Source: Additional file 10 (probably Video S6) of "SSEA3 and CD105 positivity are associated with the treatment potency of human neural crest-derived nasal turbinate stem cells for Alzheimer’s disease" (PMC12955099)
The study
The authors test NTSCs from different donors, and cells sorted from them as SSEA3+/CD105+ and then expanded to passage 5 (NTSCs-SC), in AD model mice and in cerebral organoids grown from human iPSCs of AD patients or non-AD controls.

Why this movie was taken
It is one of six recordings comparing spontaneous calcium activity in control (NAC-CO) and AD (AD-CO#1) organoids, each mock-treated or cocultured with one of two NTSC preparations. This one is a NAC-CO cocultured with NTSCs-SC for 5–6 days, the stem cells sitting in the upper chamber of a Transwell. NAC-CO is probably line NAC-CO#2. Green is the dye Fluo-4 AM, brighter when intracellular calcium rises. Live confocal imaging at 37 °C, single panel, 60 frames; frame interval and scale are not given.

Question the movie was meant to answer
Does calcium signal in this organoid change over time, and if so where, how often and how strongly?

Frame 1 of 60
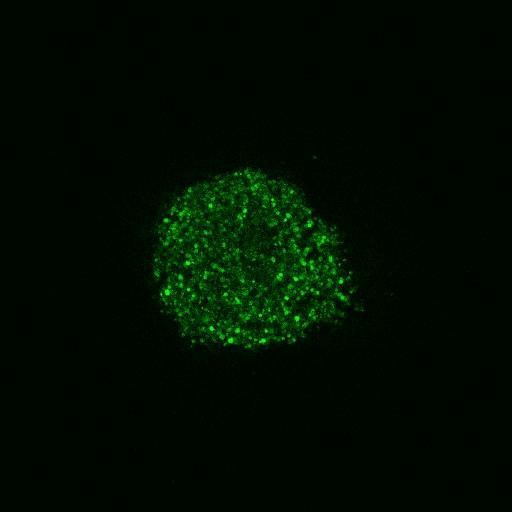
The organoid is a ball of human iPSC-derived neural tissue, which in cerebral organoids generally mixes progenitors, neurons and some glia. Its cells hold resting cytosolic calcium near 100 nM by pumping it out or into the ER. When a neuron fires, voltage-gated channels and glutamate receptors let calcium in for seconds; progenitors and glia more often release it from ER stores, giving slower rises or waves. Fluo-4 AM enters cells, is trapped once esterases cleave it, and brightens as calcium binds. The NTSCs-SC were kept across a Transwell membrane, so any effect on this non-AD tissue should come through secreted factors rather than contact. The recording asks whether cells signal spontaneously, and whether they do so singly or together.

At the start, cells throughout the optical section have retained dye, which implies active esterases and largely intact membranes. Their signal is uneven: scattered soma-sized spots stand out from dimmer neighbours, many near the rim, while a central patch is weaker. The bright cells may have high calcium, but Fluo-4 is not ratiometric, so heavier loading or dying, calcium-overloaded cells would look the same; poor dye penetration could explain the dim centre. One frame gives a baseline; only changes within individual cells will reveal activity.

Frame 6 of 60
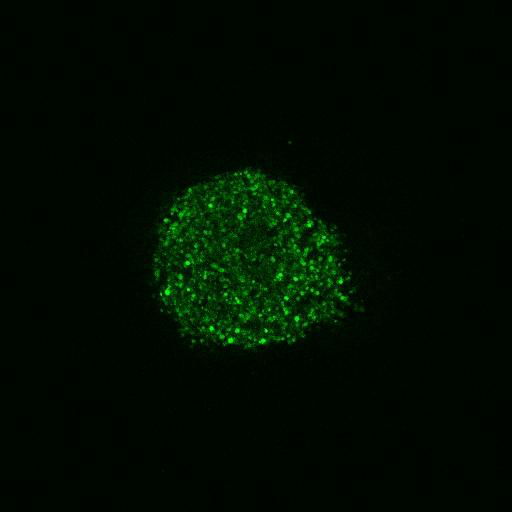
The organoid's cells hold their calcium nearly steady over these first frames, with no convincing transient in any single cell and no wave or synchronous flash across the tissue. The same soma-sized spots stay bright from frame to frame, including those along the rim, and their dimmer neighbours stay dim. Persistent brightness fits a standing difference in dye loading or resting calcium better than a firing burst, though a calcium rise longer than this interval would look the same. Slight dimming in some cells is close to the frame-to-frame flicker, and bleaching, dye export or a small focus shift could cause it.

This does not show that the neurons are silent. A single action potential's Fluo-4 signal typically fades within a second or two, so sparse firing could fall between frames if sampling is slow, and the interval is unknown. A slow, large progenitor or glial wave through this plane would be harder to miss, and none appears so far.

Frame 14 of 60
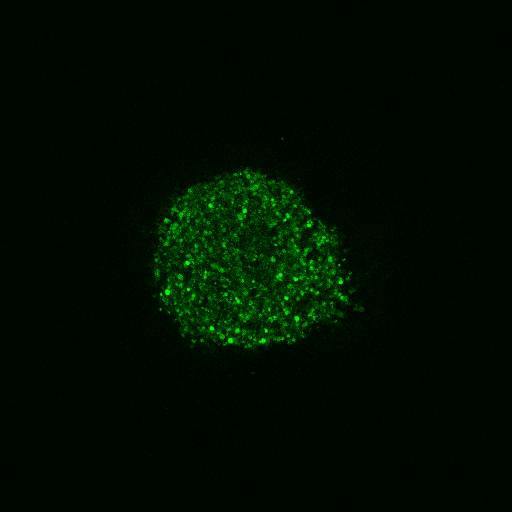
The organoid still shows no completed calcium transient, but one cell may be starting one. A small soma in the interior, between the weak patch and the rim opposite the loose flank, has brightened over the last three or four frames to roughly a fifth above its earlier level, while the tissue around it has not. That is little more than flicker so far, so whether it is calcium will depend on whether it keeps rising and then recovers. The cells that stood out earlier, including those along the rim, remain the brightest, which strengthens the case for standing differences in dye loading or resting calcium; chronically overloaded or dying cells remain possible.

Across the section the Fluo-4 signal is now about 3% lower than at the start, with the pattern of bright and dim cells preserved. A shared, gradual loss like this is more likely bleaching or dye export by anion transporters, which is faster at 37 °C, than a coordinated fall in calcium. Any transient must therefore be judged against a sinking baseline, and brief firing between frames is still not excluded.

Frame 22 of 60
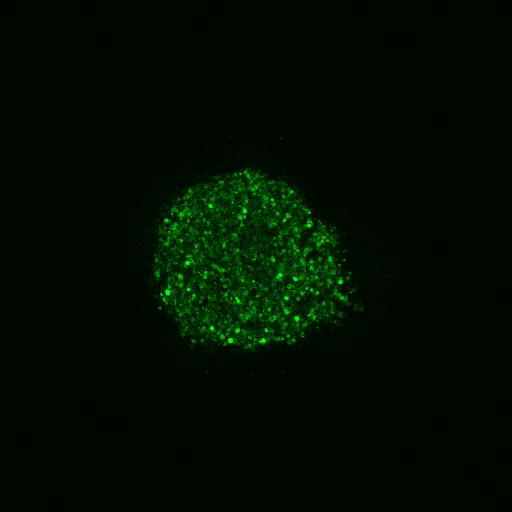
Single cells in the organoid now show weak calcium activity, while the rest of the tissue stays steady. The small interior soma that had begun to brighten climbs to about 40% above its starting level near frame 20 and is already dimming by frame 22. Separately, a cell at the rim, touching one of the brightest rim somata, brightens within two frames to about 50% above its baseline at frame 19 and is falling unevenly afterwards. Neither change spreads to adjacent cells, and a shift of focus would have altered neighbours too, so a local calcium rise is the likeliest cause. The slow, rounded rise of the first cell resembles store release or glia-like signalling, and the abrupt rise of the second a burst of entry, but without the frame interval or cell markers both readings are guesses.

The prominent cells remain bright and the weak central patch has neither filled in nor spread. A ruptured cell would be expected to lose its trapped dye abruptly, and none of the prominent ones goes dark. No wave or shared flash crosses this plane, so the activity is isolated rather than networked.

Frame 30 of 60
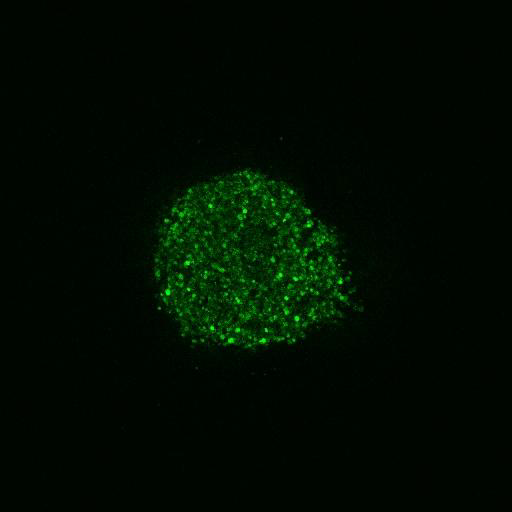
The organoid's two responding cells recover while the rest of the section stays nearly flat. The interior soma that peaked in the previous interval declines gradually and is close to its starting level by frame 30, and the rim cell is back near its own baseline by about frame 25. A rise followed by recovery in place is what calcium clearance by pumps and exchangers should look like, and it makes movement of these cells or uneven dye loading a poor explanation. The slow decline of the interior cell, over about ten frames, suggests calcium kept entering or being released as it was cleared, although the unknown frame interval leaves its true duration open.

No neighbouring cells brighten together or in sequence, and a few other somata dim slightly without having risen, which dye loss explains. Cells keep their positions, so movement is unlikely to be hiding a large response. This sparse activity cannot be credited to factors from the NTSCs-SC without the mock-treated organoid, and brief firing could still be missed.

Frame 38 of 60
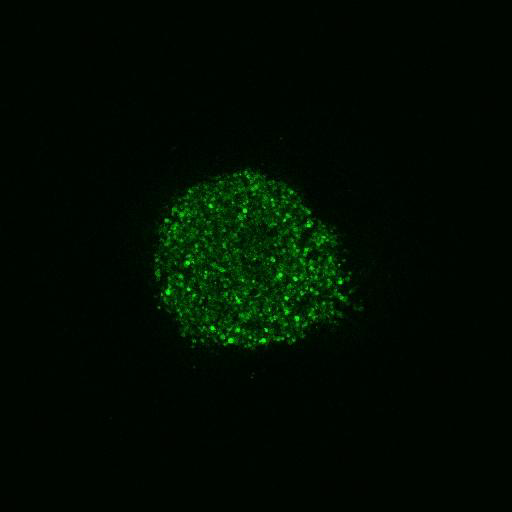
One bright cell between the weak patch and the loose flank raises its Fluo-4 signal slowly, by about 15%, from around frame 31, and stays there through frame 38; the tissue around it does not follow. A gain this small would normally be flicker, but it is held for several frames and is confined to one cell, so a modest, sustained calcium rise is probable. Because this cell is already bright, its dye may be partly saturated and the true rise larger. Elsewhere no soma makes a clear rise and recovery, and no group brightens together or in sequence; some cells end slightly dimmer without a preceding rise, which fits dye loss better than calcium clearance.

Activity therefore remains sparse and confined to single cells. Many cells here may be progenitors or immature neurons with few synapses, which would limit network bursts, but without a cell-type marker that is a guess. Strongly loaded dye also buffers calcium and can blunt small transients, so the record argues against large, shared events in this plane more strongly than against small or brief ones.

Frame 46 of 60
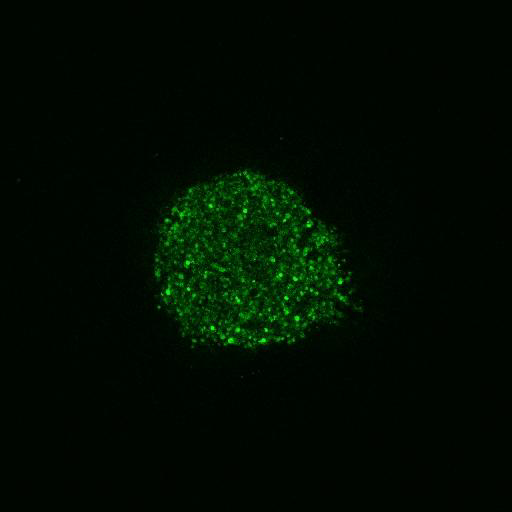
The cell between the weak patch and the loose flank recovers: its Fluo-4 signal stays raised to about frame 42, then eases most of the way back to its earlier level by frame 46, while its neighbours hold steady. This slow, small rise and fall in one cell looks like a modest calcium load being cleared by pumps and exchangers, and its return makes a lasting change in dye content unlikely. No other soma makes a clear rise and recovery, and the bright rim and interior cells are the same ones as before. The weak central patch keeps its extent.

One elongated profile beside the weak patch, possibly a process or a stretched cell, keeps its shape and signal, so no calcium wave is seen travelling along it. Over three quarters of the recording, activity has come from a few cells at different times rather than from groups, so there is no rhythm or shared drive to measure. Brief or weak neuronal firing remains unresolved.

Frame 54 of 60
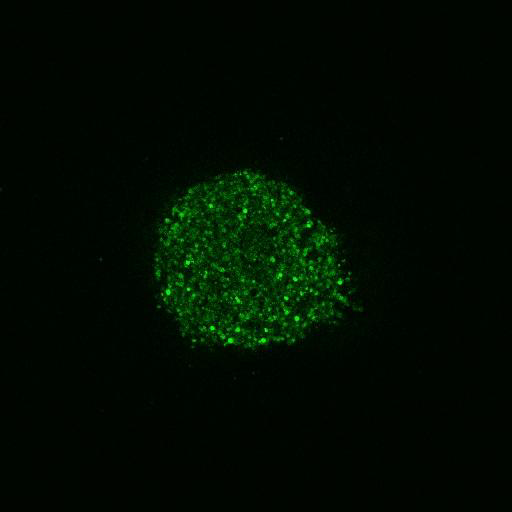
A cell just inside the rim, lying between two steady bright somata, abruptly raises its Fluo-4 signal at frame 52, by about 35–40%, and holds it through frame 54. It had been level for some forty frames, and the bright somata beside it do not change, so a focus shift is unlikely. A sudden sustained calcium entry is the probable cause. A small movement of this one cell into the optical section, or the start of calcium overload in a stressed cell, could look the same so far, and only recovery or persistence will help to separate them.

Elsewhere the bright somata persist along the rim and inside, and no neighbours brighten together or in sequence. The elongated profile beside the weak patch looks slightly less crisp in the last frame, but its total signal differs from the previous frames by only about as much as ordinary flicker, so it has not lost calcium or dye. The new event is again isolated, not network activity.

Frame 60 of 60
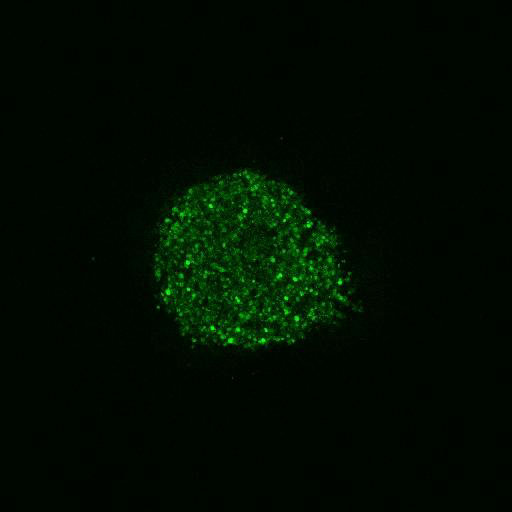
The organoid finishes with one cell still raised: the soma inside the rim that brightened at frame 52 stays about 40% above its earlier level to frame 60, with no recovery. Its bright neighbours remain steady, so a sustained calcium rise is probable, but calcium overload or movement of that cell into the section is not excluded, and the recording stops too soon to tell. No other soma makes a clear new rise, and no neighbours brighten together.

Over the 60 frames, four cells changed visibly against an otherwise stable tissue: two near frames 19–20, one from about frame 31 to 46, and this last one. None passed a signal to the cells around it. The section as a whole dimmed by about 6%, nearly all of it in the first 24 frames, best explained by bleaching or dye export. Most cells have kept their dye and position, so they are probably intact and balancing calcium leak with pumping. The sampled frames show sparse, weak, single-cell activity and no synchronous event in this plane; brief firing remains unresolved.

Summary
The organoid is human iPSC-derived neural tissue whose cells keep cytosolic calcium low by pumping it out or into the ER. Neuronal firing should add brief calcium rises, and store release in progenitors or glia slower ones, all reported by Fluo-4. The NTSCs-SC, across a Transwell membrane, could act only through secreted factors.

At frame 1, cells throughout the section hold dye unevenly: bright somata stand out, many near the rim, around a weaker central patch. The section then dims by about 6%, nearly all by frame 24, with its pattern preserved, which fits bleaching or dye export better than a shared fall in calcium. Against this stable background four single cells change. A small interior soma brightens from about frame 11, peaks near frame 20 and recovers by about frame 30. A rim cell brightens sharply at frames 18–22 and recovers. A bright cell between the patch and the loose flank rises slightly from about frame 31 to 46. A cell inside the rim steps up at frame 52 and stays raised. Their neighbours do not follow, and no wave or shared flash appears.

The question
Yes, but calcium signal changes only sparsely and weakly. The four cells, scattered from rim to interior, rise by about 40%, 50%, 15% and 40%, each once, so no frequency can be given. The rim cell is the least certain because its change is brief and close to flicker; the last may be overload or movement of the cell rather than signalling. The same analysis of the mock-treated NAC-CO recording found more and larger single-cell transients, several of them in one region near frames 16–25. With one organoid per condition, this cannot be credited to the NTSCs-SC. Isolated activity with little synchrony was also reported in other cerebral organoids at days 76–104 (PMC6739638). Rises below about 30%, or lasting less than a frame or two, could be missed here, and the unknown frame interval prevents giving durations.

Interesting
1. Most bright somata persist from frame 1 to 60. They could be a cell type with high resting calcium, stressed cells, or cells that load more dye. In brain slices Fluo-4 AM loads glia preferentially (PMC11727817), so glia-like cells are one possibility. A ratiometric dye such as Fura-2, a death marker, and staining of the same cells for neuronal, glial and progenitor markers would separate these.

2. The transients differ in shape: one rises and falls slowly, one rises within two frames, one steps up and stays. They could be store release, a burst of calcium entry, and sustained entry or overload, but the shapes alone are weak evidence. Faster imaging with a known interval, then TTX to block firing or thapsigargin to empty the ER stores, would test this.

3. The central patch stays weak throughout, at roughly three fifths of the surrounding interior. It could be a progenitor zone, a lumen, a dying core, or tissue the dye or light reaches poorly. I am confident it is there but not why. A z-stack, followed by sectioning and staining for SOX2, cleaved caspase-3 and nuclei, would test this.

